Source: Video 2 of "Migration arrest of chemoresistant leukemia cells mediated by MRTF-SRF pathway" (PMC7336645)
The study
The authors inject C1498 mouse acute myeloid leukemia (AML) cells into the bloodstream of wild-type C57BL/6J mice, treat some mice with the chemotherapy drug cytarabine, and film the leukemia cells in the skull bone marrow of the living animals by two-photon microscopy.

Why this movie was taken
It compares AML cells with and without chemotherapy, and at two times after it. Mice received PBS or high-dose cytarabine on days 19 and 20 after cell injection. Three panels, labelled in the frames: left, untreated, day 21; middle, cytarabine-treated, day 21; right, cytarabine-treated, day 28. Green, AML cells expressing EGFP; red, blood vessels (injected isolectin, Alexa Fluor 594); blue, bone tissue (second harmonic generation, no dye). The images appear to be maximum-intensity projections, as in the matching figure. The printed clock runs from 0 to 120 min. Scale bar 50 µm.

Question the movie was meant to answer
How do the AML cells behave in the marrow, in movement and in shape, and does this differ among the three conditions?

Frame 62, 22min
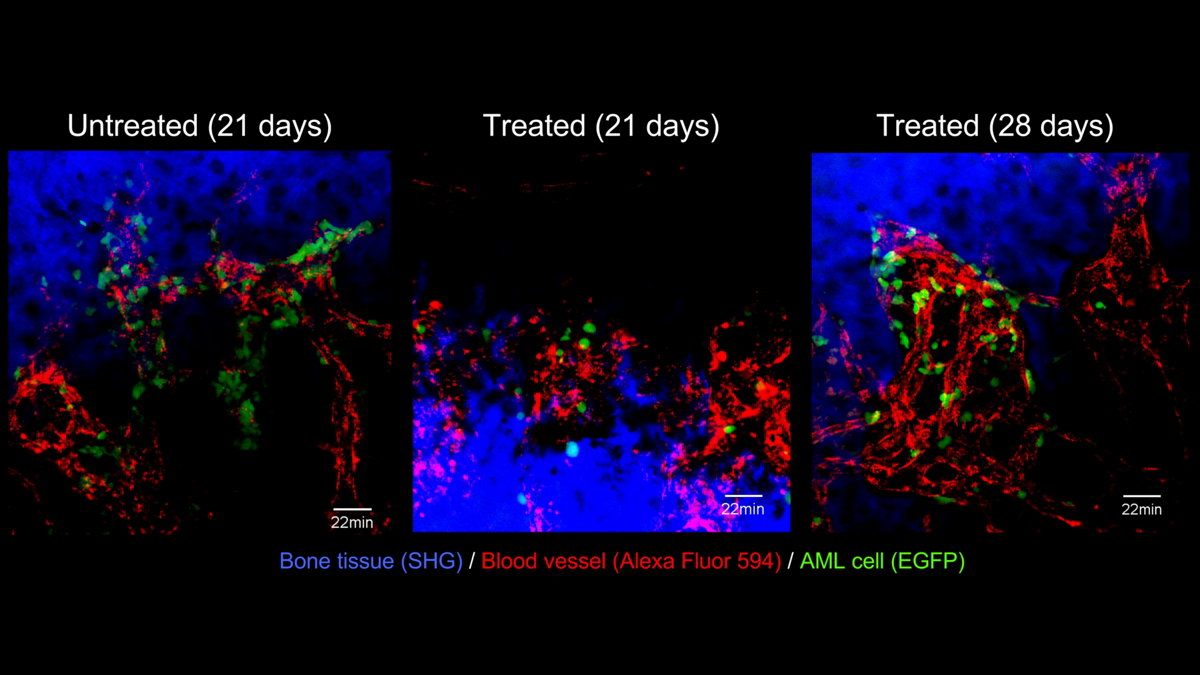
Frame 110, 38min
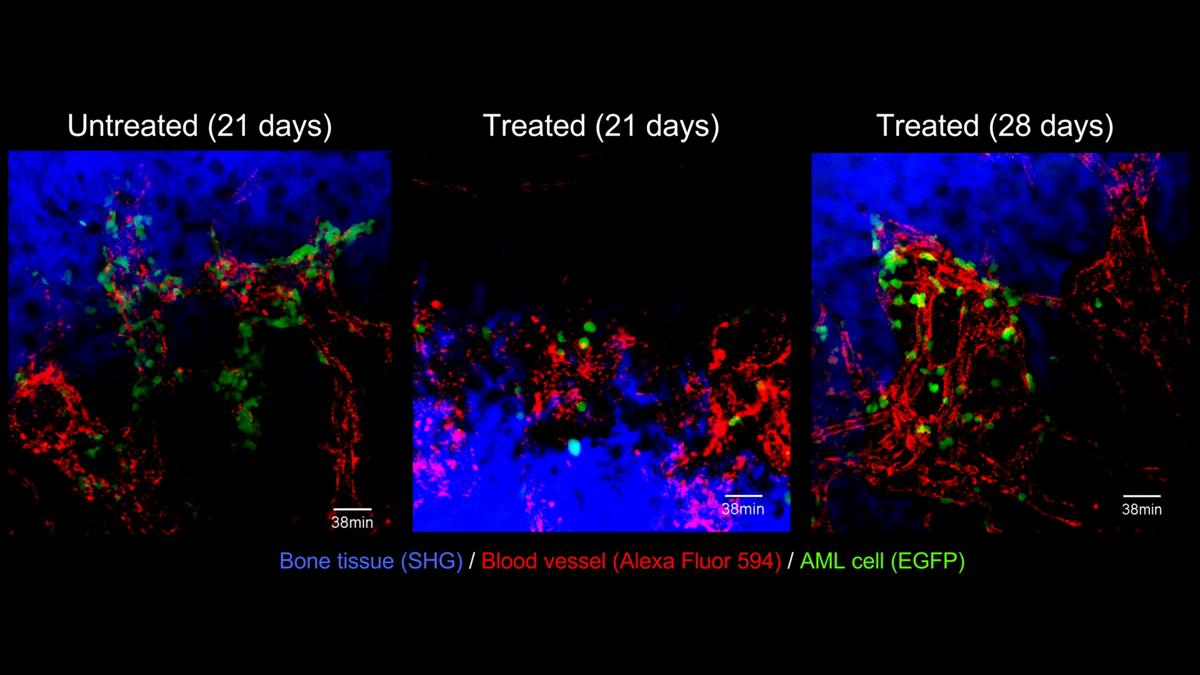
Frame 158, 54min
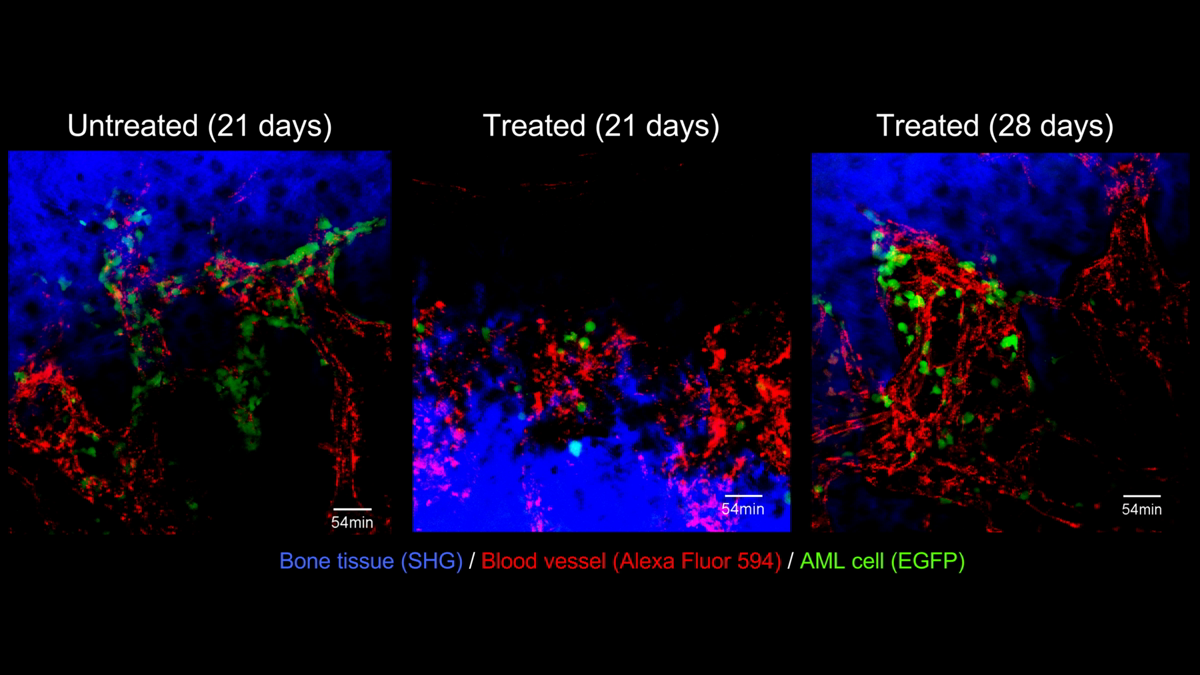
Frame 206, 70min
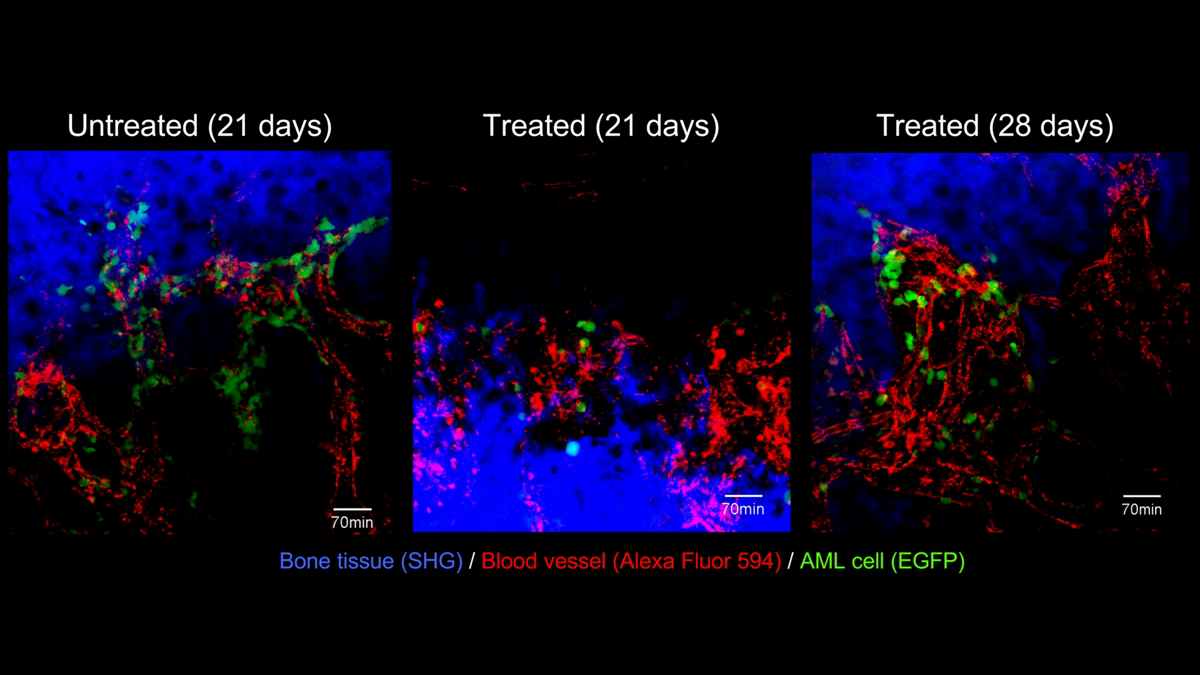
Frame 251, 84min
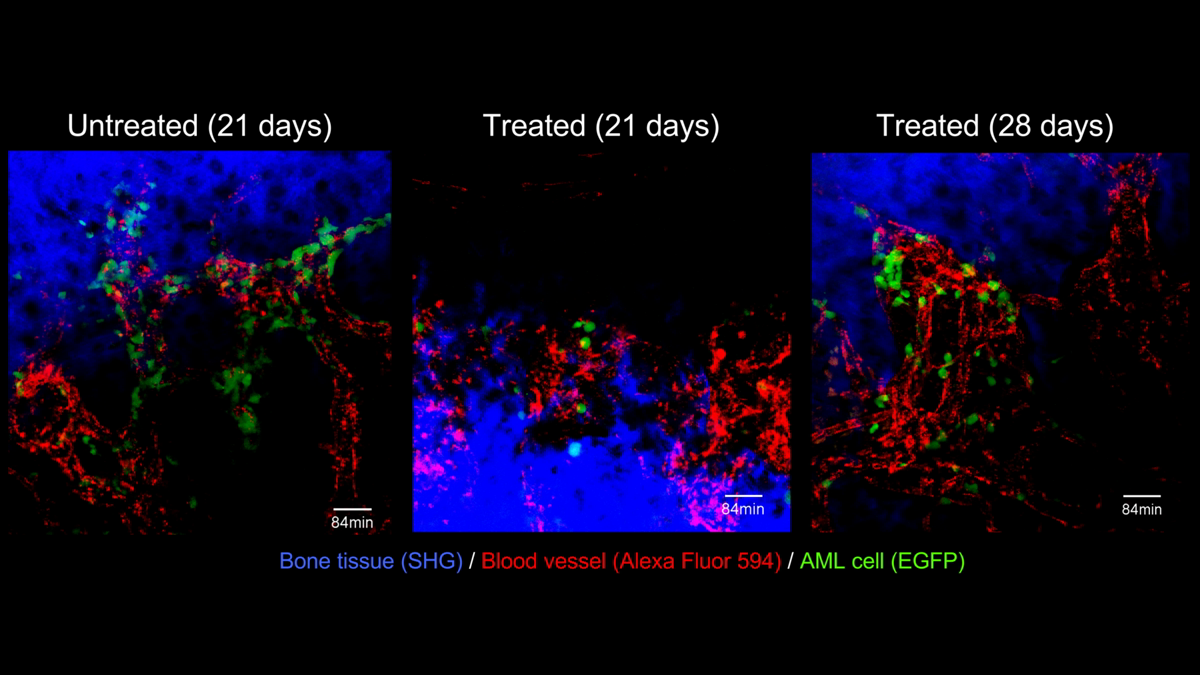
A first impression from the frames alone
A vacated site on the far margin is reoccupied: the late migrating cell crawls to where the dispersed clump had been. Round cells lie around this spot in the first minutes, a bright clump is centred there from about 30 to 58 min, and it is empty by about 74 min. From about 100 min one cell crawls toward it. By 116-120 min that cell sits, within about a cell diameter, where the clump was centred at 52-54 min. This revises note 7, which said cells use this margin without returning to the same spot. Repeated occupancy by what may be different cells would fit a fixed docking place, such as a vessel contact, stromal cell or chemokine source, rather than cells simply sticking to each other. Chance return along a narrow margin is the main alternative, and this is one event.

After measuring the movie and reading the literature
One leukemia cell reaches an emptied spot
In one film of treated mouse bone marrow, a spot where leukemia cells had clumped stood empty for about half an hour before one cell crawled to it, a single event that chance or the shape of the marrow and its vessels could explain and that does not show a docking site.

One cell in one field did what the first reader described. In the day-28 panel, bone is steady to 0.1 px. The clump spot is filled at 34-58 min, empty at 70-106 min, and filled again by one cell at 116-118 min. I followed that cell from 90 min, moving at 2.3 µm/min.

Whether the spot attracts cells is not settled. The tests that would settle it, 3D tracks and niche stains, are not possible from this film, and I ran no null for two cells sharing a route. The late cell also does not dock: it stays within a cell diameter for about 8 min and moves 6.5 µm in its last step.

Counts give mixed answers. This spot is the largest return in its panel, 123 of 199 reoccupied pixels. Without it, vacated pixels are revisited at 1.3%, against 1.2% of the surrounding marrow or 4.3% of other visited pixels; at a lower threshold the rate is 2.7%, against 1.4% or 5.0%. So there is no stable sign of a general pull. With 43 vacated centres, 0.3-2 chance returns are expected, and 3 of 43 centres were revisited, several of them belonging to this one spot (inference). Simulated walkers end there in 2-13% of runs.

Two cells, about 80 min apart, came in over nearly the same last 20 µm, within about 4 µm. Further back their approaches differ by 9-15 µm, so a shared lane is only suggested. Vessel signal is above the panel median along that stretch but nearly absent at the end point. The authors describe AML movement along vessels, so marrow and vessel shape is the simplest reading, at about even odds. It is inferred.

Depth is the main gap. Bone and vessel signals halve in this panel only, and the similar brightness of clump and late cell is near saturation.

The source figure plots the event without remark: Fig. 1B, flipped vertically, shows late colour over the earlier footprint. In other movies the pixel tests disagree: the early and middle parts of Video 1 favour returns, while its late part and Video 3 do not, and none was checked by eye. PMC6446728 reports exploratory AML motion in the same bone, with no return to a spot left by other cells in the passages I read. Overall: a real single event, ordinary in kind, cause untested.

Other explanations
1. Chance, picked out afterwards (about 30%). For: 43 vacated cell-scale centres at threshold 60 (26-51 across thresholds); base rates of 0.7-4.9% give about 0.3-2 returns by chance. Found: 3 of 43 centres revisited (4 of 51 and 1 of 26 at the other thresholds), and several of these belong to this one spot. Simulated walkers end within 7.4 px in 2-3% (random) or 6-13% (persistent) of runs, 8-23% within 12 px. Against: the size of the event.
2. Fixed docking place (about 12%). For: repeated occupancy; including this spot, vacated pixels are revisited at 8.7% against 1.4% of the surrounding envelope (threshold 60). Against: that excess is mostly this spot. Without it, the rate is 1.3% against 1.2% of the envelope or 4.3% of other ever-visited pixels. At threshold 40 it is 2.7% against 1.4% or 5.0%, at threshold 90 0% against 0.9% or 3.1%. So the answer depends on comparator and threshold. The late cell does not stop. CXCL12, VCAM-1 and stroma cannot be tested here.
3. Different depths, overlapping only in projection (about 5%). For: this panel dims. Against, weakly: similar but near-saturated peak green, 236-242 against 239-249; a static cell keeps its brightness.
4. The same cell returning (about 3%): by eye the late cell is separate from both visible remnants at 76-86 min, identity not proven.

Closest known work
Nearest opened: PMC7336645 (source, read through): AML cells move along vessels, and Fig. 1B plots this spot. PMC6446728 (opened, passages): intravital AML in calvarium with random-like, diffusive or subdiffusive motion and a 'distinct sites visited' measure. Same: exploratory AML motion in skull marrow. Differs: MLL-AF9 model; no return to a spot left by other cells in the passages read. Left as new: one return and a shared final 20 µm by two cells. PMC4649139 (not opened) defines the niche as where HSCs stop moving; the late cell here did not stop.

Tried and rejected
Lateral drift: rejected. Shift test: late arrivals fall on vacated pixels more than on shifted maps in all three panels (0.35 against 0.14 at day 28, 0.33 against 0.06 untreated, 0.14 against 0.01 treated day 21, threshold 60). This favours returns in general, but the near-immobile panel shows it too, so wobble and marrow shape explain much of it and it is not specific to day 28. Looser revisit counts gave 17% at day 28 and 30% untreated, and 9% at day 28 and 18% untreated: by those counts day 28 is not special. An earlier wording, that the whole routes of the two cells coincide, is withdrawn.

